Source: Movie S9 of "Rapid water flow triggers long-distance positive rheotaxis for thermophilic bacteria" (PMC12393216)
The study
The authors film Thermus thermophilus HB8, a rod-shaped bacterium without flagella, on glass at 70°C, with and without water flow. They compare wild type with mutants of type IV pili (thin surface filaments that extend and retract), including mutants lacking the putative motor ATPases PilT1 or PilT2.

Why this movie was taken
It is part of a bead assay for pilus dynamics. Fluorescent silica beads, 200 nm across, are added as markers because they can attach to pili, which are not themselves labelled here. The movie shows a ΔpilT2 mutant cell with beads under dark-field microscopy, in nutrient-free buffer in a sealed chamber, so no flow is applied. The region of interest is the leading pole; the frames do not label which end this is. Orange and blue triangles are the authors' marks on beads, coloured by direction relative to the cell pole. Single panel; printed clock 0.0 to 13.0 s, frames 0.1 s apart; scale bar 3 µm. Companion movies show wild type.

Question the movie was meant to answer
How, if at all, do beads near the leading pole of a ΔpilT2 cell move relative to that pole, and how fast and how often?

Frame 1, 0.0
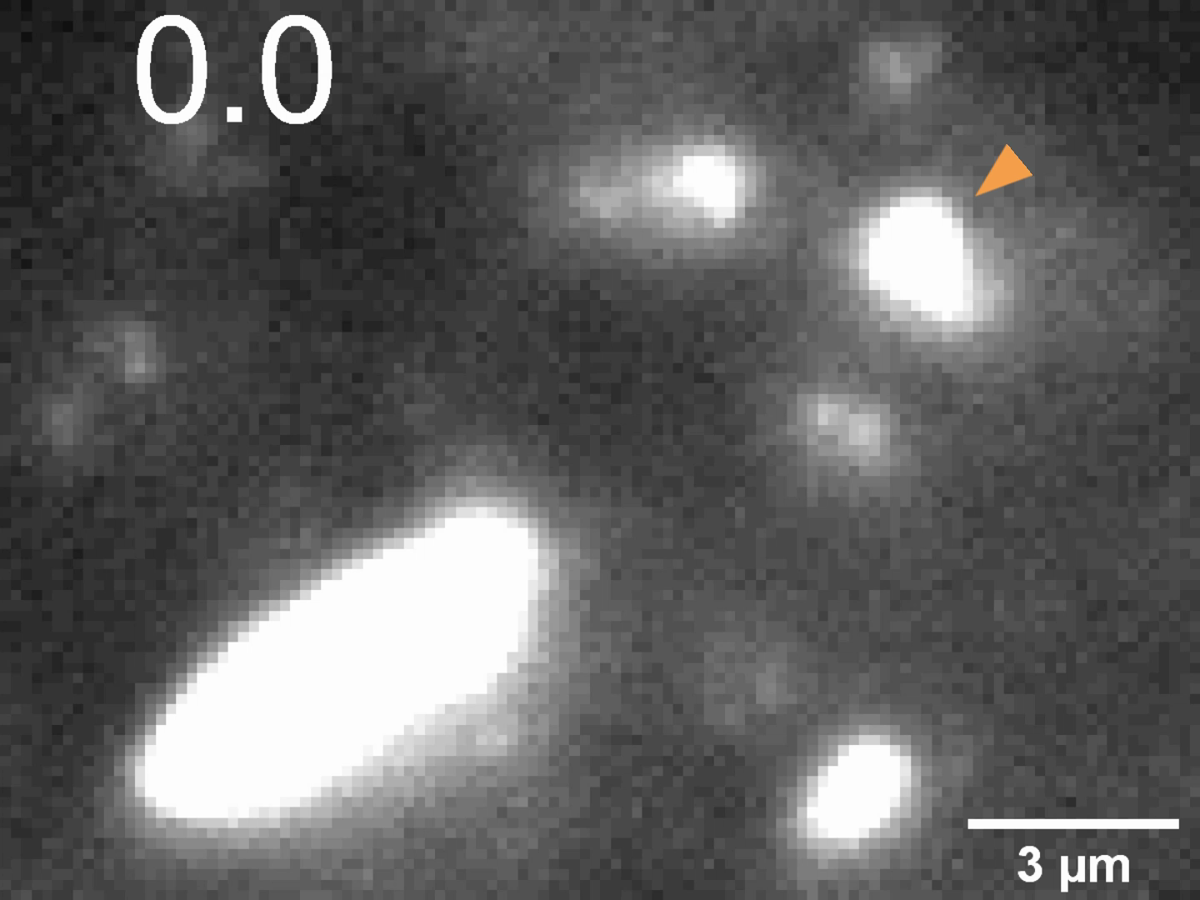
This ΔpilT2 Thermus cell rests on glass at 70 °C in still, nutrient-free buffer, so with no flow applied, directed bead movement would probably come from the cell itself, against a background of Brownian jitter. The rod spans roughly 7 µm here, though strong dark-field scattering inflates its outline, and likewise makes 200 nm beads look micrometre-sized; the brightest could also be clumps.

In bacteria with type IV pili, an envelope-spanning machine assembles pilin subunits into a thin filament, driven by an extension ATPase, usually PilB. PilT-type ATPases power disassembly, which shortens the filament and pulls on whatever its tip or shaft has caught. Thermus has two putative motors of this class, PilT1 and PilT2; this cell lacks PilT2. The pili are invisible, so beads stand in for them: a bead drawn steadily toward the pole would report retraction, and one carried outward would suggest extension. The test is whether either persists without PilT2.

At time zero there is only a starting position. The authors have marked a bright bead almost 7 µm beyond the nearer pole, probably the leading one. Thermus pili average about 3 µm (PMC12024867), so only an unusually long one would reach it. Other beads lie around it. One frame cannot show whether any is tethered to a pilus, stuck to the glass or drifting freely.

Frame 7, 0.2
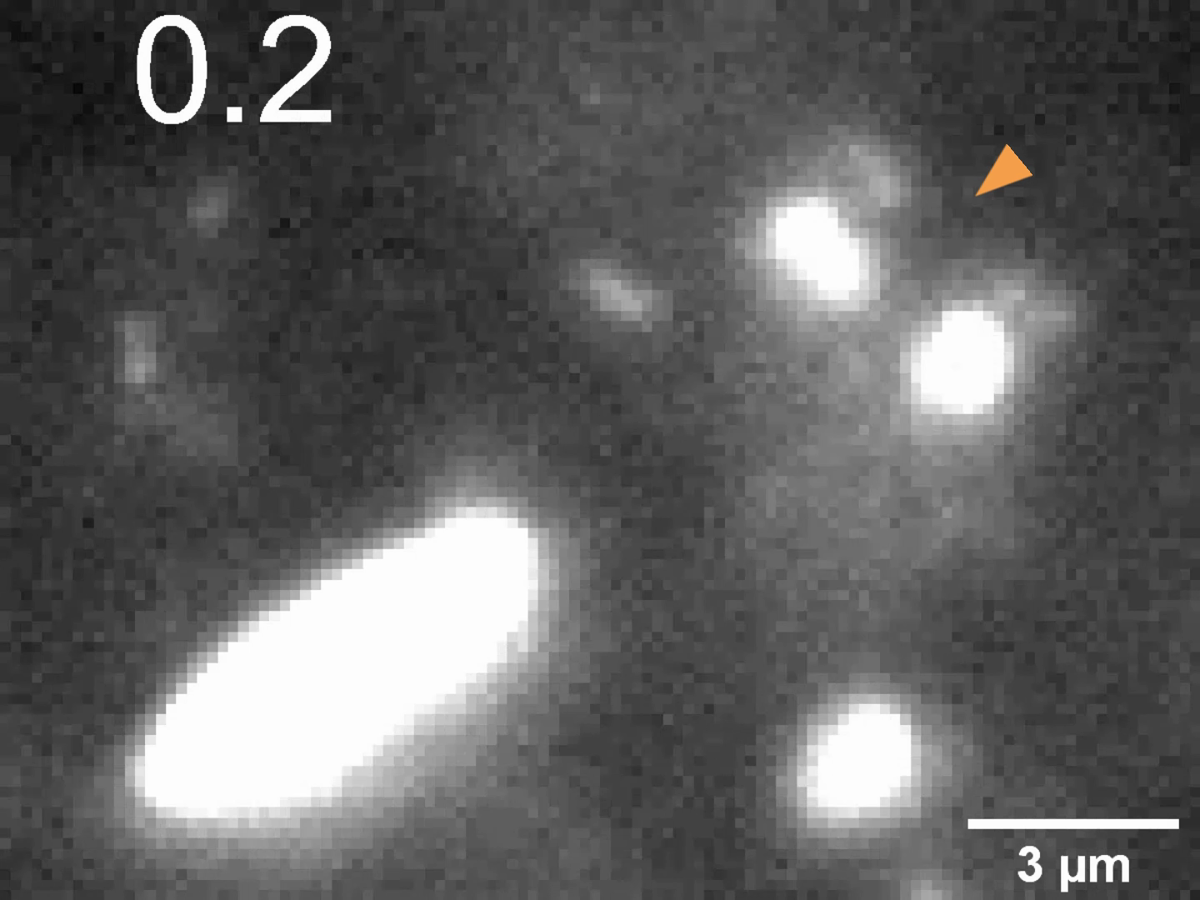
The bead near this ΔpilT2 pole is wandering, with no clear sign yet of being reeled in. In 0.2 s the marked bead travels about 1.5 µm, but mostly across the direction to the pole, so its distance from the pole barely falls, staying between 6 and 7 µm. A retracting pilus should shorten that distance steadily.

Its neighbour also shifts nearly 2 µm sideways without approaching. For a free 200 nm bead in water at 70 °C, diffusion alone predicts roughly 2 µm in this time, so thermal motion is enough to explain both. Their similar direction could be chance or a slight local drift of the buffer. A slack or long pilus could still be holding the marked bead while it swings.

The bright bead beside the cell moves only about 0.4 µm, probably because it is a larger clump or partly restrained. The cell itself stays put, so these displacements are not produced by its crawling.

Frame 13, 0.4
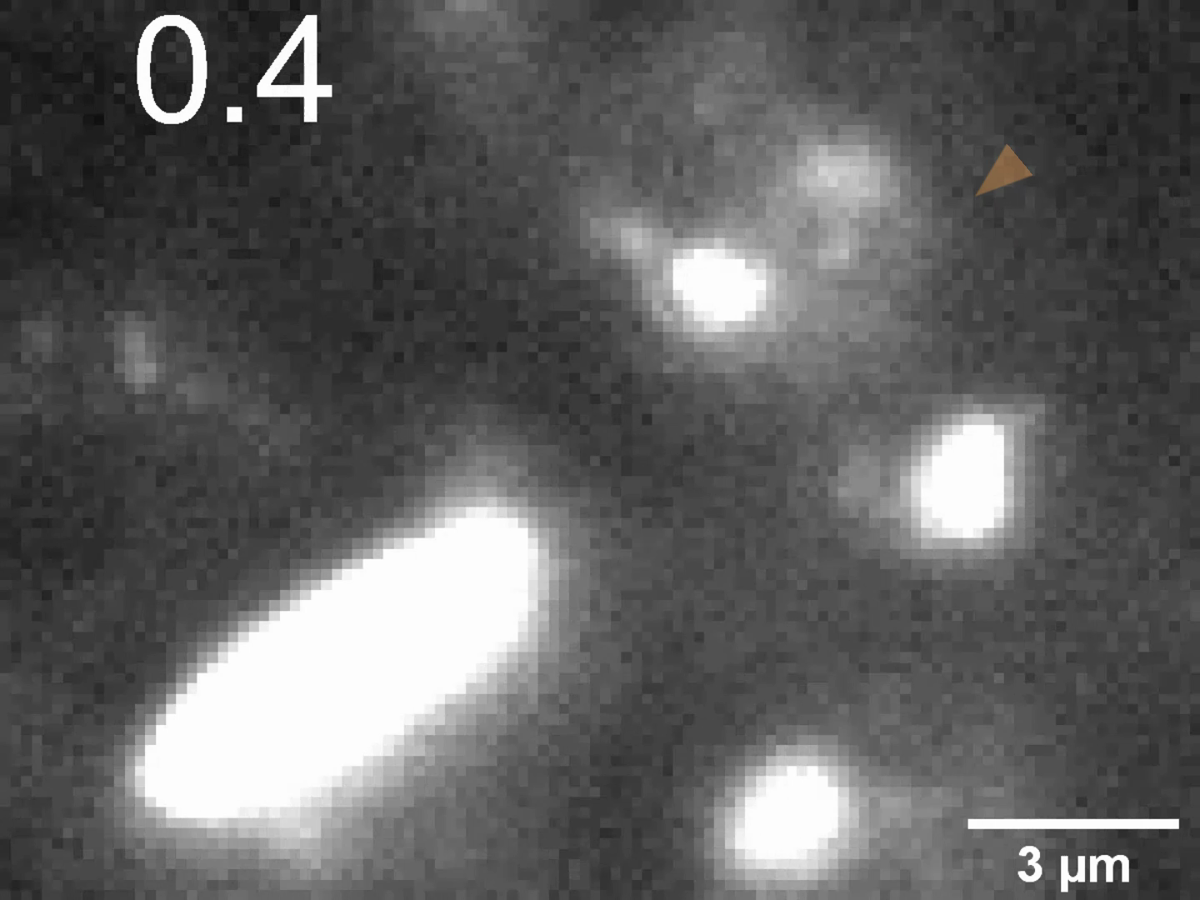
The ΔpilT2 cell's marked bead starts to close on the pole while it swings widely, as a bead on a shortening pilus could. It comes from about 6.7 to 6.2 µm in two inward steps, roughly 2 µm/s, while moving about 1.6 µm sideways. Wild-type Thermus pili retract at about 3 µm/s and extend at about 1 µm/s in bead assays (PMC12024867), so this pace is plausible for a motor, probably PilT1 here. Two steps are too few to rule out diffusion.

A second bright bead, almost on the cell's long axis at 0.2 s, approaches faster, from about 5.8 to 4.4 µm at roughly 7 µm/s. That is more than twice the wild-type retraction speed, and a free 200 nm bead would typically shift about 1.6 µm along any one line in this time, so diffusion explains it better. A few more tenths of steady approach by either bead would favour pulling.

The third bead now moves 1.3 µm, weakening my suggestion that it was restrained. The cell stays still.

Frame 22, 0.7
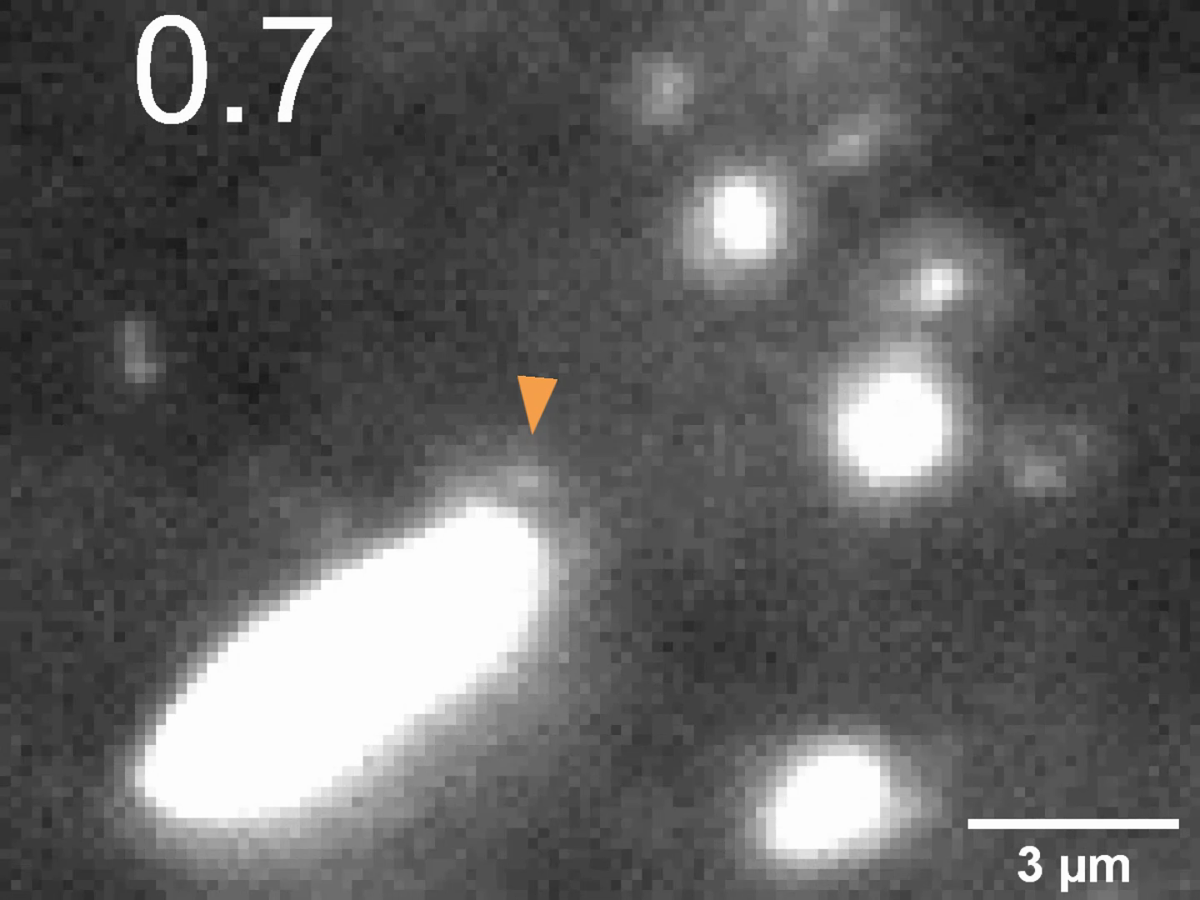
The ΔpilT2 cell now shows two inward movements at once, one far out and one at the envelope. The bright bead marked at the start keeps coming, from about 6.2 to 5.5 µm in three inward steps, roughly 2.5 µm/s, near the pace reported for wild-type pilus retraction.

A second mark of the same colour appears at 0.5 s beside a faint small spot at the pole. This spot is a different bead, because the first marked bead is still over 5 µm away and can be followed throughout. From 0.5 to 0.7 s it brightens and closes on the envelope by about 0.2 µm, roughly 1 µm/s. A free 200 nm bead would typically wander about 2 µm in that time, so it is probably tethered or stuck, though cell glare blurs such fine movement. A pilus near the end of its retraction would look like this.

The bead that rushed inward by 0.4 s turns back, from about 4.4 to 5.3 µm, as diffusion predicts. The cell stays still.

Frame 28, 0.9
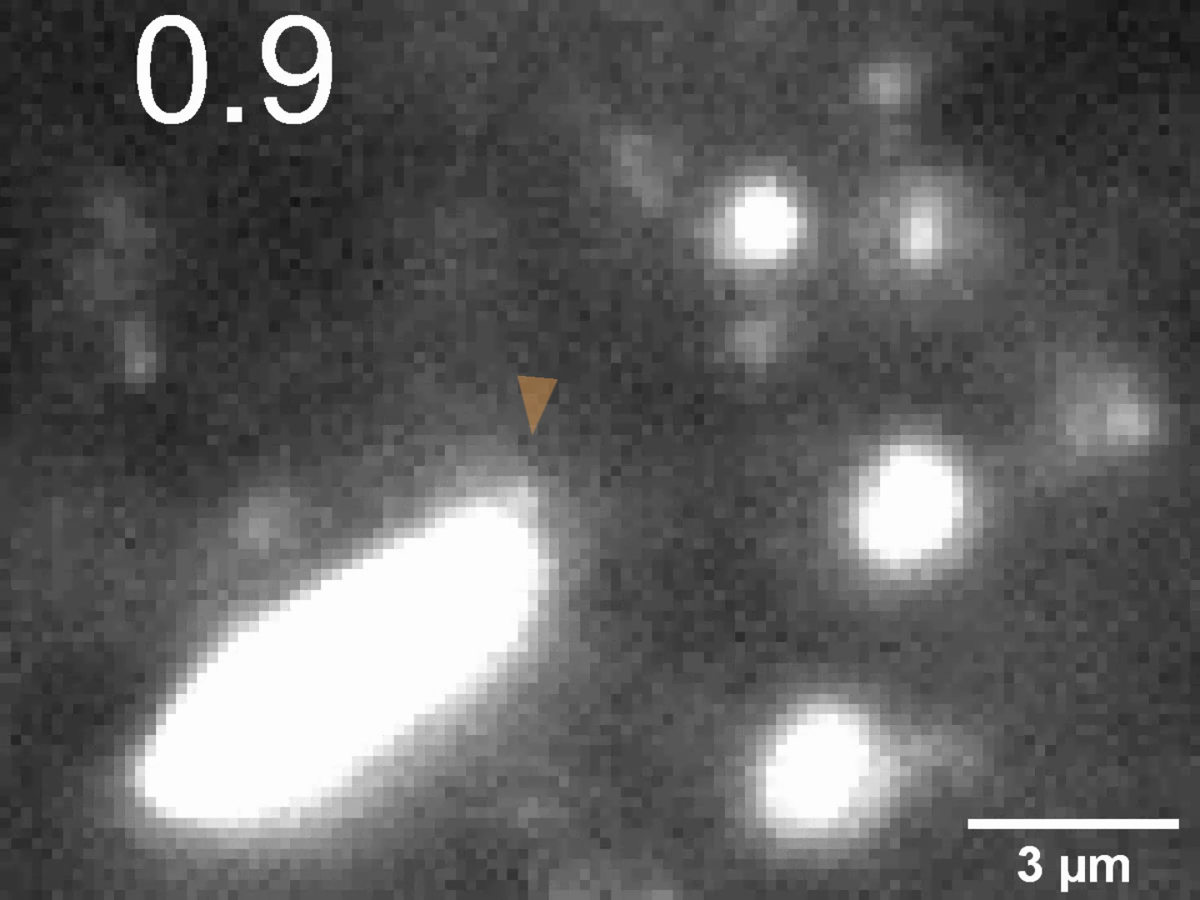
A small bead finishes a short inward trip against the ΔpilT2 pole, as expected if a pilus had shortened fully and left its cargo at the envelope. The spot draws another 0.2 to 0.3 µm closer between 0.7 and 0.9 s, roughly 1 µm/s, and merges with the cell's glare as a slight bulge. No bead is seen leaving the pole, so there is no sign of outward transport yet. Its slow, one-way approach for about 0.4 s favours tethering or sticking over free diffusion, but does not show which motor, if any, brought it in.

The bright bead marked at the start pauses, swinging about 1.2 µm sideways while staying about 5.4 µm from the pole. A bead pivoting on a stiff pilus would keep its distance like this, though two steps could do so by chance. The other bright bead ends slightly farther away. A faint bead along the cell's flank also wanders, without heading to the pole. The cell stays still.

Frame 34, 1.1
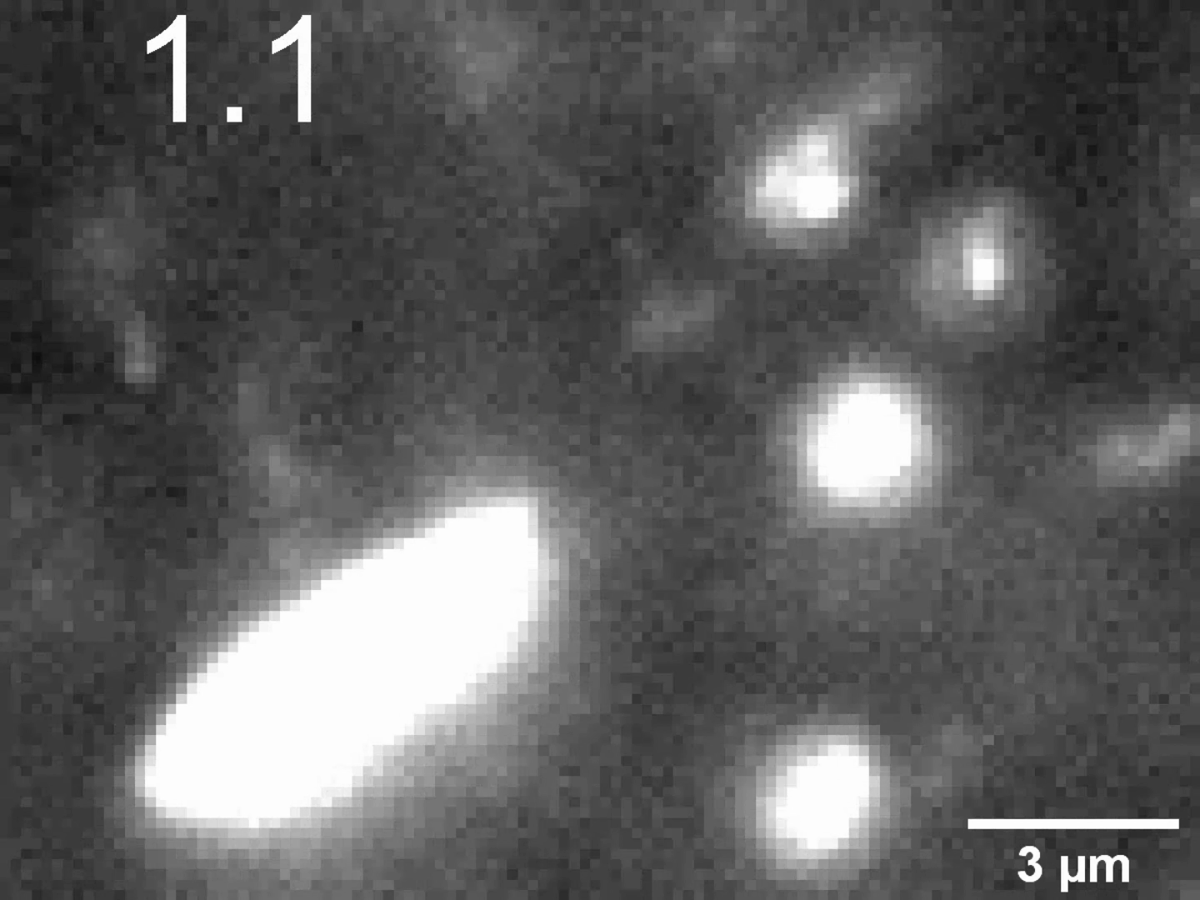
The ΔpilT2 cell's marked bright bead resumes its approach, which now looks more like pulling than wandering. It closes from about 5.4 to 5.0 µm in two inward steps, roughly 2 µm/s, while swinging about a micrometre sideways. In the first 1.1 s it has come in by almost 2 µm without one clear outward step, whereas a free bead should step out about as often as in. A pilus shortened by PilT1 would do this.

At the pole, the authors' second mark fades out by 1.0 s, while the small bead is still only a slight projection. By 1.1 s the pole keeps a sharp corner with no separate bead, so the bead probably remains against the envelope, hidden in the cell's scattered light. No bead is seen travelling outward.

Another bright bead recedes by about a micrometre and the third stays near 5.6 µm, so no shared buffer drift carries the marked one. The cell still does not advance, so any pilus retraction here pulled cargo, not the body.

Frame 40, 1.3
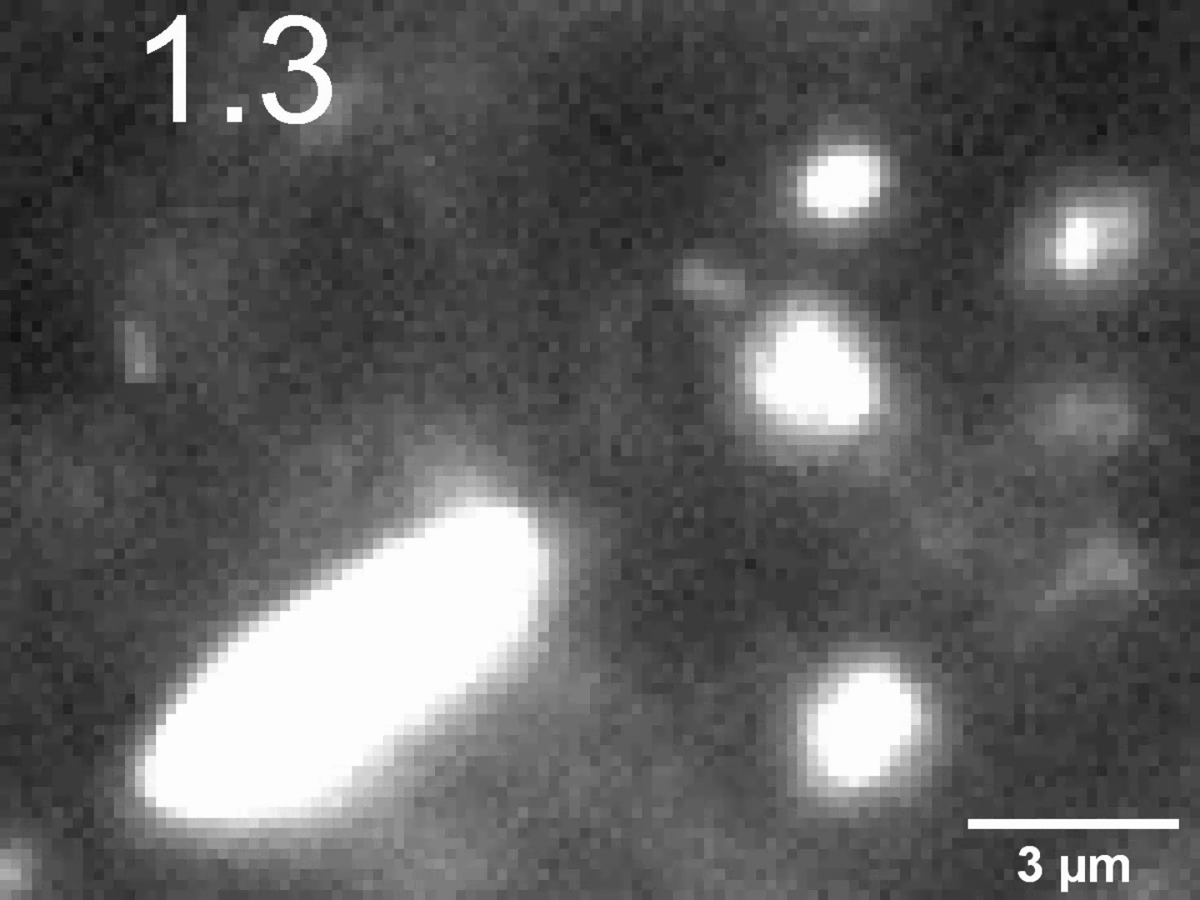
The ΔpilT2 cell probably holds its marked bead on a shortening pilus: in two more inward steps it closes from about 5.0 to 4.7 µm. Its motion is strongly uneven. Since the start, its 0.1 s steps have scattered by about 0.75 µm sideways but only about 0.13 µm along the line to the pole, on top of a steady inward shift. Free diffusion would scatter equally in both directions. A stiff pilus pivoting at its base would allow the swing and restrain the rest, and its retraction by PilT1 would supply the inward drift.

The pole loses the sharp corner seen at 1.1 s and is smoothly rounded by 1.2 s, with only a diffuse glow beside it. The small bead there may have settled behind the cell's glare, moved out of focus or detached, but none is seen travelling outward.

A faint bead about 3.4 µm away recedes to about 4.2 µm, reversing its sideways direction between steps as a freely diffusing bead would, and one bright bead recedes by over half a micrometre. The cell still does not advance.

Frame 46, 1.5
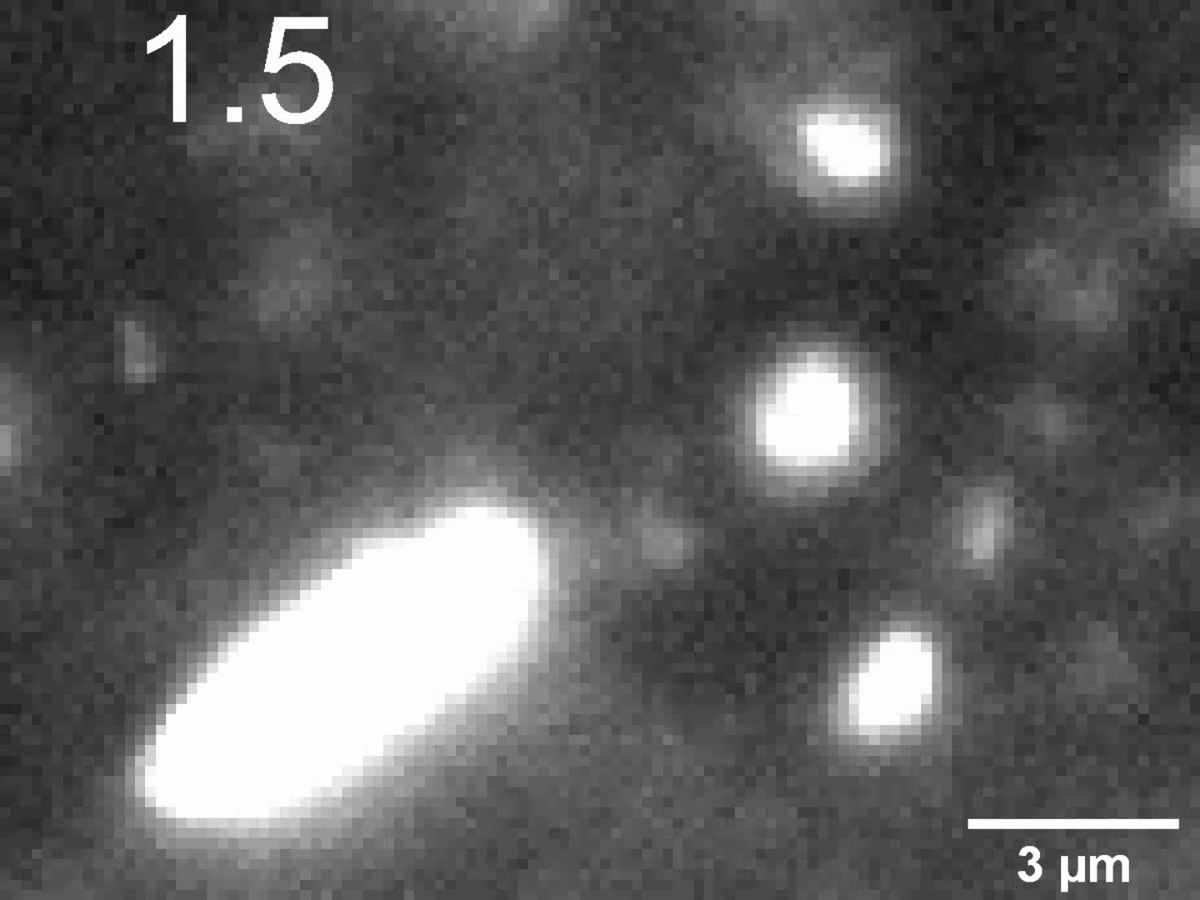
The ΔpilT2 cell keeps reeling its marked bright bead in slowly, from about 4.7 to 4.4 µm, roughly 1.5 µm/s. Two other bright beads recede slightly, so no shared drift explains it. It slows and speeds up between steps, which fits a pilus motor that pauses, but bead jitter on a tether could look the same.

A faint small bead makes a faster approach, probably the one that had receded by 1.3 s. It comes from about 4.3 to 2.7 and then 1.9 µm from the pole, assuming it is the same bead in all three frames. That averages roughly 12 µm/s, about four times the retraction speed reported for wild-type Thermus pili (PMC12024867), and its path slants past the pole. A free 200 nm bead would often move this far, so diffusion is the better explanation.

A faint spot off the cell's flank does not move, so it is probably stuck to the glass. The cell has not advanced either, and no bead is seen leaving its pole.

